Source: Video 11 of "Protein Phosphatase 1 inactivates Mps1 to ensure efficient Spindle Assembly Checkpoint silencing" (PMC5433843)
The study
The authors use cultured Drosophila S2 cells and in vitro assays to ask how the checkpoint kinase Mps1 is regulated by Protein Phosphatase 1 (PP1-87B in flies) during mitosis, both at kinetochores and in the cytosol.

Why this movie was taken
It is one of a set of live recordings of S2 cells depleted of CENP-C by RNAi, a treatment used to obtain cells without kinetochores, so that only non-kinetochore Mps1 is tested. The cells express EGFP-Mps1 K231A/F234A (green), in which two residues of a PP1-docking motif are changed to alanine, under Mps1 regulatory sequences, and mCherry-α-Tubulin (red, microtubules). Companion movies show wild-type Mps1 and other conditions. Single panel, spinning disk confocal, each frame a maximum intensity projection, one every 4 min. The printed clock runs from -8 to 160 min, with 0 set at nuclear envelope breakdown. Several cells are in view; the one with clear red signal is at upper right. No scale bar is shown.

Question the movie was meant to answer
How does a cell without kinetochores progress through mitosis, and with what timing, when it expresses this Mps1 mutant?

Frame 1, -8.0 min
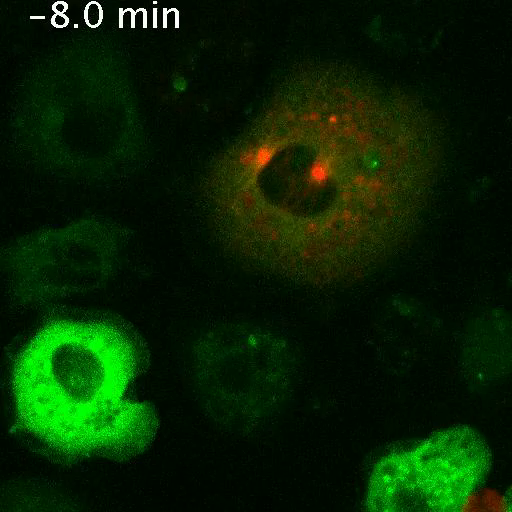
The cell with tubulin signal is in late prophase, preparing to build a spindle. It has two centrosomes, seen as intense mCherry-α-tubulin foci that have already separated and sit against the nucleus, one of them apparently pressed into a groove in it. The nuclear envelope still works as a barrier, because both tubulin and EGFP-Mps1 K231A/F234A fill the cytoplasm but are largely kept out of the nucleus. Smaller tubulin spots are scattered through the cytoplasm; their identity is unclear. Neighbouring cells look like interphase cells, with Mps1 levels that vary widely and an excluded nucleus where one can be made out.

Normally, Mps1 concentrates at unattached kinetochores, activates itself by phosphorylation and promotes assembly of the checkpoint complex that restrains APC/C, so cyclin B and securin persist until chromosomes attach. PP1 can reverse Mps1 activation. CENP-C depletion is meant to remove the kinetochore platform, which should weaken this signal and also leave chromosomes without proper spindle attachments. The docking mutant should bind PP1-87B poorly, so any Mps1 activated in the cytosol may stay active. The test is how long this cell remains in mitosis after envelope breakdown; kinetochore loss itself cannot be verified here, since no kinetochore marker is present.

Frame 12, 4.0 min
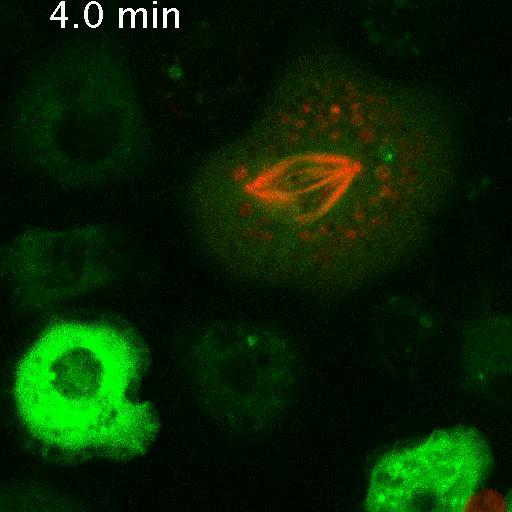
The cell opens its nuclear envelope and, within one 4 min interval, builds a bipolar spindle. The nucleus still excludes tubulin and Mps1 at -4 min, though its groove has relaxed as the adjacent centrosome moved outward. By 0 min both proteins have entered and become concentrated there, Mps1 to roughly twice its cytoplasmic level, leaving darker patches that are probably condensed chromosomes. In other Drosophila cells soluble tubulin and Mad2 also gather in this space in early prometaphase (PMC6003134), so a similar confinement may hold Mps1 near the chromosomes before many microtubules are present. By 4 min thick bundles converge on two poles about a third farther apart, and the cytoplasmic tubulin haze dims, consistent with free tubulin being drawn into polymer.

So bipolar assembly does not visibly fail after CENP-C depletion. In other cells, centrosomal, chromatin-driven and augmin-dependent nucleation can build spindles without kinetochores, and motors and crosslinkers bundle the microtubules. Mps1 stays enriched over the spindle but forms no kinetochore-like puncta; the bright spot beside it predates envelope breakdown. In a companion cell that keeps its kinetochores, the same mutant forms bright puncta within 5 min of breakdown, so their absence here supports kinetochore loss, though small remnants cannot be excluded. The bundles are therefore probably not kinetochore fibres; one ends without clearly reaching the opposite pole. Four minutes is too early to judge mitotic timing.

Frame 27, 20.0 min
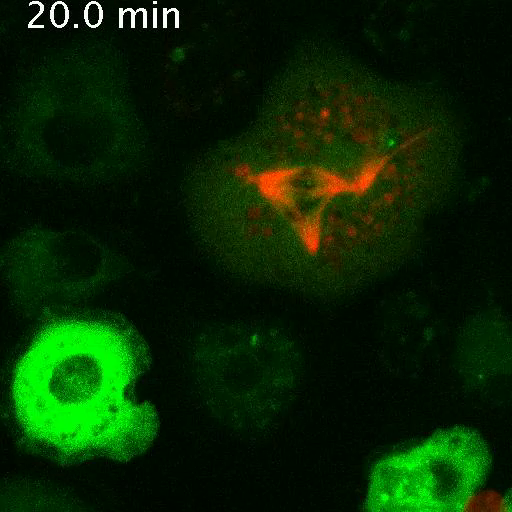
The cell remains in mitosis, but its spindle becomes tripolar. The bundle that ended short of the opposite pole at 4 min gathers into a third focus by 8 min, and this pole then moves outward and sharpens. That revises my earlier reading: bipolarity was only transient. Because only two centrosomes were evident in prophase, the new pole is probably acentrosomal, made by motors such as Ncd and dynein gathering microtubule minus ends, although a hidden extra centrosome is possible. A companion CENP-C-depleted cell with wild-type Mps1 also gathers a third corner by 16-20 min, with its two bright centrosomes at the other two corners, so the extra pole does not require the mutant.

By 16 min one original pole kinks and a thin bundle projects beyond it, lengthening toward the cortex by 20 min. Weak pole cohesion, unrestrained microtubule sliding or cortical pulling could explain this; missing kinetochore fibres may contribute. Dark patches, probably chromosomes, remain between the poles, with no clear segregation or furrow. Mps1 remains concentrated over the spindle, without convincing kinetochore puncta. At 20 min, continued mitosis does not yet demonstrate a checkpoint-dependent delay.

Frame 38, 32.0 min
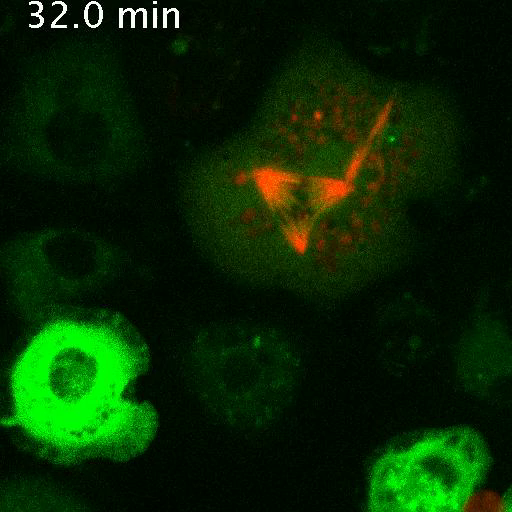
The cell is still in mitosis at 32 min, and one spindle corner has split into an inner focus and an outlying microtubule rod. Most of the change comes by 24 min: tubulin that was concentrated just beyond the kink now lies near the far end of a straight bundle, which has swung about the corner and then extends only slightly. Outward sliding by motors or cortical dynein probably moved this array. Its tip may carry the original centrosome, while minus-end clustering maintains an acentrosomal focus at the corner, but a centrosome marker would be needed to test this.

The three-cornered body persists, with bundles enclosing dark, probably chromosomal regions. There is no clear segregation, spindle disassembly or furrow, so APC/C-driven exit is not yet evident. Non-kinetochore Mps1 activity could be sustaining the arrest, but residual kinetochore signalling is possible and the delay needs comparison with controls. Mps1 stays enriched over the spindle; its separate bright spot does not follow the swinging rod, arguing against attachment to it.

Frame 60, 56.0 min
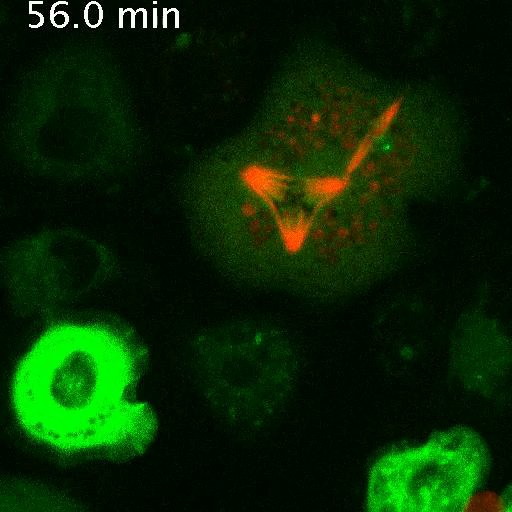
The cell holds its mitotic state to 56 min while the multipolar spindle is slowly remodelled rather than dismantled. The direct microtubule bridge between the split corner and the pole opposite it weakens by 44 min, is briefly continuous again as a thin strand at 52 min, then opens at 56 min with both ends frayed. The third pole gathers more tubulin and fans toward the central, probably chromosomal, dark patches. The poles therefore now look like separate half-spindles, still joined through the third pole by thin curved bundles. Motor clustering probably keeps each focus tight while weak crosslinking lets the bridge come and go. The outlying rod lengthens slightly and thickens into two tapered segments, perhaps overlapping arrays.

I see no chromosome separation, midzone or furrow, so this is not anaphase. A companion CENP-C-depleted cell with wild-type Mps1 already grows astral fibres at 24 min and has midzone bundles between separated masses by 28 min, so this cell is delayed relative to that control. Persistent activity of the PP1-docking mutant could explain it, but one cell of each kind is a thin comparison and residual kinetochores remain possible. Mps1 stays enriched over the spindle, without kinetochore-like puncta.

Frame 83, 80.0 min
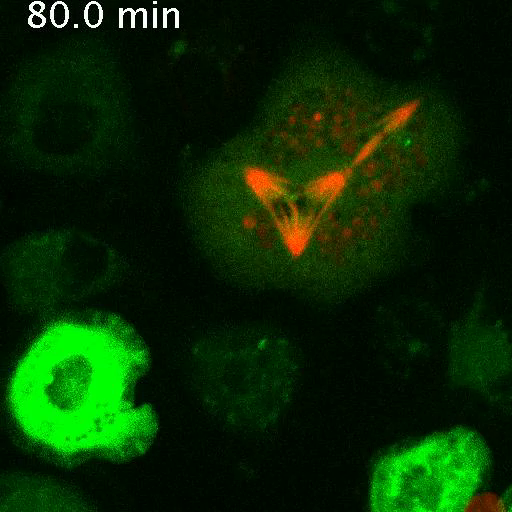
The cell is still in mitosis at 80 min, continually rearranging the connections between its poles without leaving that state. The frayed bridge between the split corner and the opposite pole fills in and straightens around 60-64 min, then opens again from 72 min, so its loss at 56 min was again reversible. Meanwhile the third pole's side bundles straighten and strengthen, and by 80 min curved fibres run between the dark, probably chromosomal patches. Antiparallel crosslinking and motor sliding probably keep making and breaking these links, while minus-end focusing holds the poles together.

The outlying array extends and angles outward, its two tapered segments joined by a thinner stretch, consistent with sliding. The Mps1 spot moves with it this time, so loose association or shared cytoplasmic drift is possible.

With no segregation, midzone or furrow, the delay grows more convincing. It fits persistent Mps1 activity away from kinetochores after PP1 docking is impaired, but this cell alone cannot separate that from residual kinetochore signalling.

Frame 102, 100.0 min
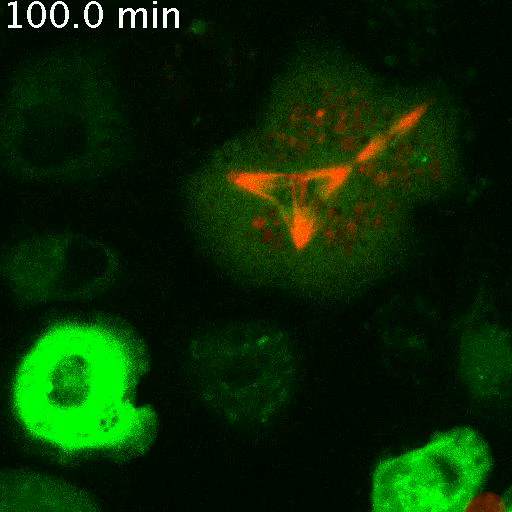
The cell is still in mitosis 100 min after envelope breakdown, and its spindle is now changing which poles are linked. Through 92 min the split corner and the opposite pole are only weakly connected. Their bridge then fills in, becoming a continuous thick bundle by 100 min, while these poles move only about a tenth farther apart. Meanwhile the straight side bundle from the third pole to the corner thins away, and that pole's fibres now run to the middle of the bridge. Opposing microtubules have probably been captured and crosslinked there, with a kinesin-5 such as Klp61F sliding them apart.

Pole separation could suggest anaphase B, but it is small, dark, probably chromosomal gaps still flank the central fibres, and there is no clear segregation or furrow, so I favour continued prometaphase-like remodelling. Persistent Mps1 activity therefore remains plausible, though unproven. The Mps1 spot drifts away from the outlying array, which weakens the loose association I suggested at 80 min.

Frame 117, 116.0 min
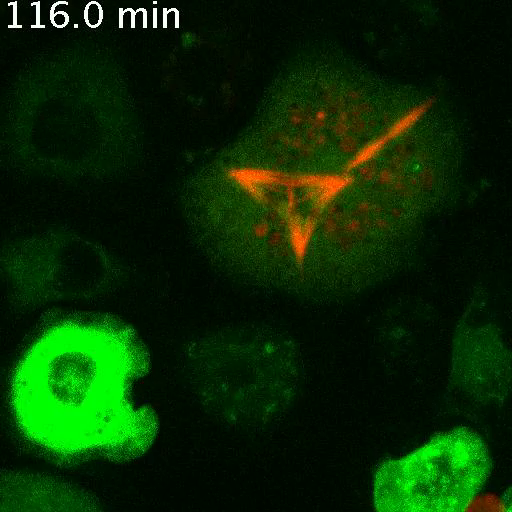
The cell is still in mitosis at 116 min, and its three main poles have rejoined into a closed triangle. The bridge from the split corner to the opposite pole loosens into separate strands around 108-112 min, then draws back into a thick bundle. The side link from the corner toward the third pole, lost by 100 min, partly re-forms at 104 min, is gone again by 112 min and is thick at 116 min, while that pole sharpens and stretches outward. The links therefore still make and break, so the 100 min bridge was not a lasting switch. Crosslinkers probably capture opposing microtubules while minus-end motors keep the poles focused.

The two segments of the outlying array merge into one tapered bundle, its base now slightly offset from the corner, perhaps by further sliding and weaker attachment.

A long-standing shallow notch in the cell edge smooths out rather than ingressing, so it was not a furrow. Without segregation or a midzone, anaphase B looks still less likely. Nearly two hours in mitosis fits sustained checkpoint output from the mutant kinase, with residual kinetochores the main alternative.

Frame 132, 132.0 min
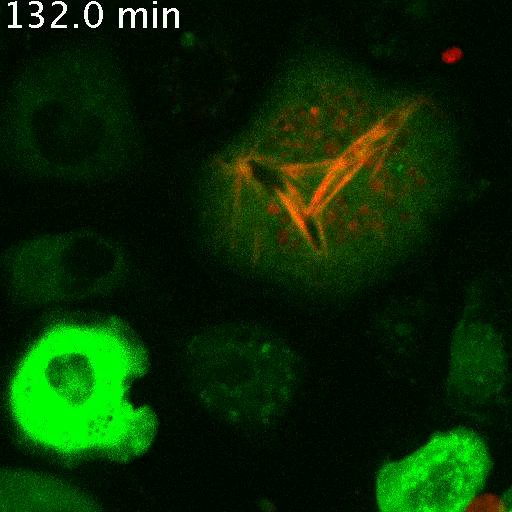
The cell now appears to leave mitosis after about two hours. From 120-124 min, thin astral microtubules grow from the pole opposite the split corner, while dense pole bundles loosen into longer, separate fibres. Falling Cdk1 activity in other cells stabilises and lengthens microtubules in this way, so APC/C has probably become active. The wild-type Mps1 companion cell, also CENP-C-depleted, reaches this stage at 24 min.

The corner focus dissolves by 128 min, and its fibres join the outlying array into bundles reaching toward the third pole. Short fibres also curve out past the array's tip at 128-132 min, whereas neither the corner nor the third pole grows clear astral fibres. This modestly supports my guess that the corner was acentrosomal and that the tip carries the displaced centrosome.

By 132 min, sharply dark masses excluding tubulin and Mps1 lie beside the astral pole and inside the third pole, with a smaller one possible near the array's tip. They are probably compacted chromosomes in an irregular multipolar anaphase, with midzone-like bundles between them. The wild-type companion also moves masses apart, so spindle sliding, passive transport or residual kinetochores could each contribute. No furrow is visible. Exit is therefore long delayed but not blocked, as expected if checkpoint output slowly weakens.

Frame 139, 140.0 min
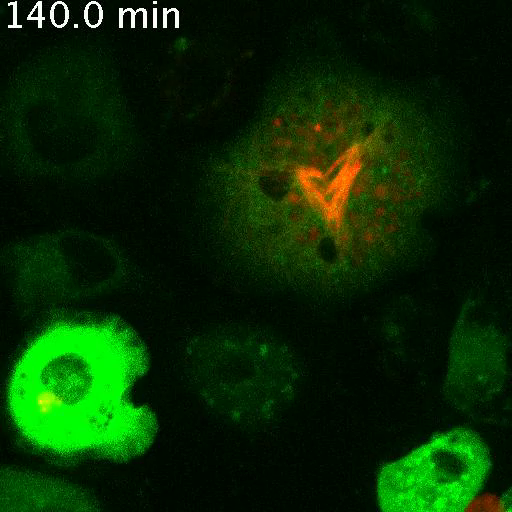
The cell progresses from irregular anaphase into a telophase-like state, confirming that the long delay has ended. Pole-side microtubules disappear first: the astral fibres are mostly gone by 136 min, and by 140 min only faint strands reach past the masses. Tubulin instead concentrates in a compact, V-shaped set of bundles between them, so the midzone reading at 132 min now looks stronger. As Cdk1 activity falls in other cells, Feo (the fly PRC1) and kinesins stabilise overlapping plus ends while polar microtubules depolymerise, which probably explains this pattern.

The two large dark masses become rounder and lie beyond the bundle ends, with two smaller ones near the former array's tip. They are probably chromosome groups starting to form separate nuclei of unequal size, as expected from segregation without proper attachments. Their exclusion of tubulin and Mps1 suits envelope reassembly, but compact chromatin already excluded both. The spread cell is starting to contract, and a shallow notch reappears close to where the edge was notched during the arrest, so it is weak evidence for a furrow. Mps1 is concentrated along the midzone bundles, at least twice the level of the surrounding cytoplasm, probably because it rides on or beside the packed microtubules; the rest of the cytoplasm looks slightly more granular. Neither change reports its kinase activity.

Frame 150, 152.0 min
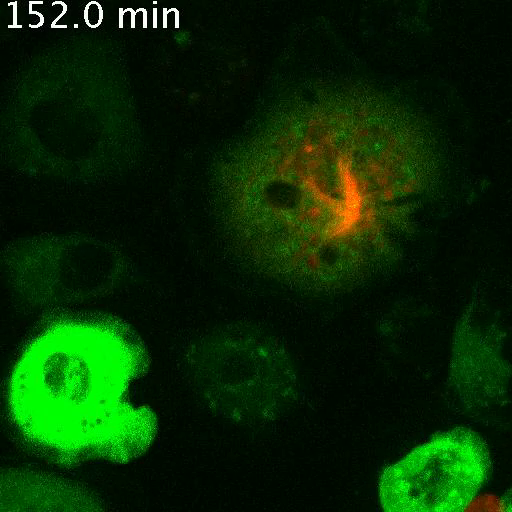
The cell is compacting its midzone while its edge retracts, and a one-sided attempt at cytokinesis is possible but uncertain. The arms of the V close together by 144 min, then fuse by 148 min into a thick bundle that shifts and bows toward the notched side of the cell, leaving one thin side branch at 152 min. Feo and the kinesin-6 Pavarotti probably pull the overlaps together. At 152 min a narrow dark cleft and radiating folds appear in the facing edge, the cleft pointing at the bundle's bend. In other fly cells, centralspindlin there recruits the RhoGEF Pebble, which activates Rho1 and actomyosin. But the cell's spread area has shrunk by about 15% since 128 min, the cleft opens near the old notch, and the wild-type companion shows similar radiating folds around much of its edge at mitotic exit. Contraction of the whole cortex therefore explains the folds at least as well as a furrow.

The larger chromatin mass gains a smooth outline, suggesting a nucleus re-forming with its envelope. The second mass becomes smaller and fainter, and of the two minor ones, one is still distinct at 148 min but not clearly at 152 min. Unequal nuclei therefore remain likely. Mps1 stays concentrated along the compact midzone bundle as exit proceeds.

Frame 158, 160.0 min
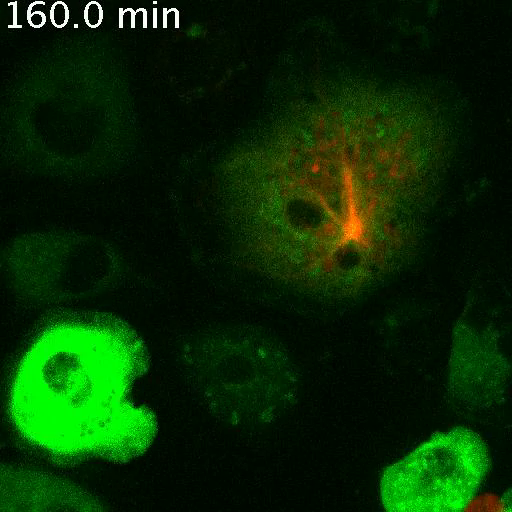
The cell re-forms unequal nuclei in one undivided cytoplasm. The clefts facing the midzone multiply into a fan at 156 min, then vanish by 160 min as the cell spreads out again and regains part of its lost area. A weak Rho1-driven furrow may have regressed, but folding of a retracting edge, followed by respreading, now fits better.

The midzone bundle straightens and narrows, while tubulin concentrates at its end beside the smaller nucleus, with fibres splaying around it. Feo-based compaction could explain this, or a centrosome there may be starting an interphase array. The two nuclei move closer together and remain unequal; the smaller enlarges and regains a sharp outline, so its earlier fading was not loss. This fits envelope sealing and nuclear import, with Mps1 still excluded from both and concentrated along the bundle.

This cell therefore spent about two hours in mitosis before exiting. In the companion recordings, a CENP-C-depleted cell with wild-type Mps1 starts exit at about 24 min, and cells whose mutant also lacks the T490 activation site, or that also lack BubR1, lose their spindles by about 20 min. Together these point to active PP1-resistant Mps1 holding the checkpoint on through BubR1. Each is a single cell, so population timings and a direct kinetochore marker are still needed.

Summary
Active Mps1 promotes checkpoint complexes that restrain APC/C, and PP1 can reverse that activation. Here the PP1-docking mutant is tested in a cell meant to lack kinetochores. The cell was in prophase at -8 min, with two separated centrosomes and Mps1 kept out of the nucleus. At envelope breakdown Mps1 entered and became concentrated in the former nuclear space, about twice the cytoplasmic level, and it stayed enriched over the spindle without kinetochore-like puncta. The cell built a bipolar spindle by 4 min, which gained a third pole by 8 min. By 24-32 min one corner had split into an inner focus and an outlying microtubule array. Until 116 min the links between poles repeatedly broke and re-formed, probably through motor sliding and crosslinking, without clear segregation. At 120-124 min astral fibres grew and bundles loosened. By 132 min dark, probably chromosomal masses lay apart with midzone-like bundles between them. Pole-side microtubules were mostly lost by 140 min and the midzone, rich in Mps1, compacted by 148 min. The cell contracted by about 15% in area until 152 min, edge clefts came and went, and by 160 min two unequal nuclei shared one cytoplasm.

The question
The cell forms a spindle promptly, stays in mitosis for about two hours, then exits through an irregular, multipolar anaphase without visibly dividing. The movie answers the timing question clearly for this one cell: the 32 and 100 min frames show persistent mitosis, 120-132 min shows exit and 160 min shows re-formed nuclei. The mechanism needs the companion recordings. A CENP-C-depleted cell with wild-type Mps1 starts exit at about 24 min. Cells whose mutant also lacks the T490 activation site, or that also lack BubR1, lose their spindles by about 20 min. A cell that keeps its kinetochores shows the same mutant as bright puncta, which are absent here. Together these support active, PP1-resistant Mps1 sustaining the checkpoint away from kinetochores. Kinetochore loss, Mps1 activity and APC/C activity are still not reported directly, and each comparison is one or two cells, so small kinetochore remnants and cell-to-cell variation remain possible.

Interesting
1. The spindle gains a third pole and one corner sheds a long array. An acentrosomal focus may have formed while a centrosome was displaced. The wild-type companion also gains a third corner away from its two centrosomes, so the extra pole does not require the mutant. The changes are clear, pole identity is moderately likely. Test: a centriole marker, with Ncd or dynein depletion.

2. Mps1 concentrates in the nuclear space at 0 min, before thick bundles form, and later along the midzone. Other fly cells confine tubulin and Mad2 there early in mitosis (PMC6003134), so checkpoint signalling without kinetochores may occur in the spindle region as well as the cytosol. The enrichment is clear, its role is a guess. Test: photobleaching of Mps1, with and without microtubules, and an activity sensor for each place.

3. The cell compacts a midzone yet does not divide. The clefts at 152-156 min fit retraction of the whole cell edge at least as well as a furrow. A long arrest is not needed for this failure, because the quickly exiting wild-type and BubR1-depleted companions also end with two nuclei in one cytoplasm, as do cells that keep their kinetochores. Strong spreading of the cells may prevent furrowing, which is a guess. Test: image Pavarotti, active Rho1 and myosin in spread and rounded cells.

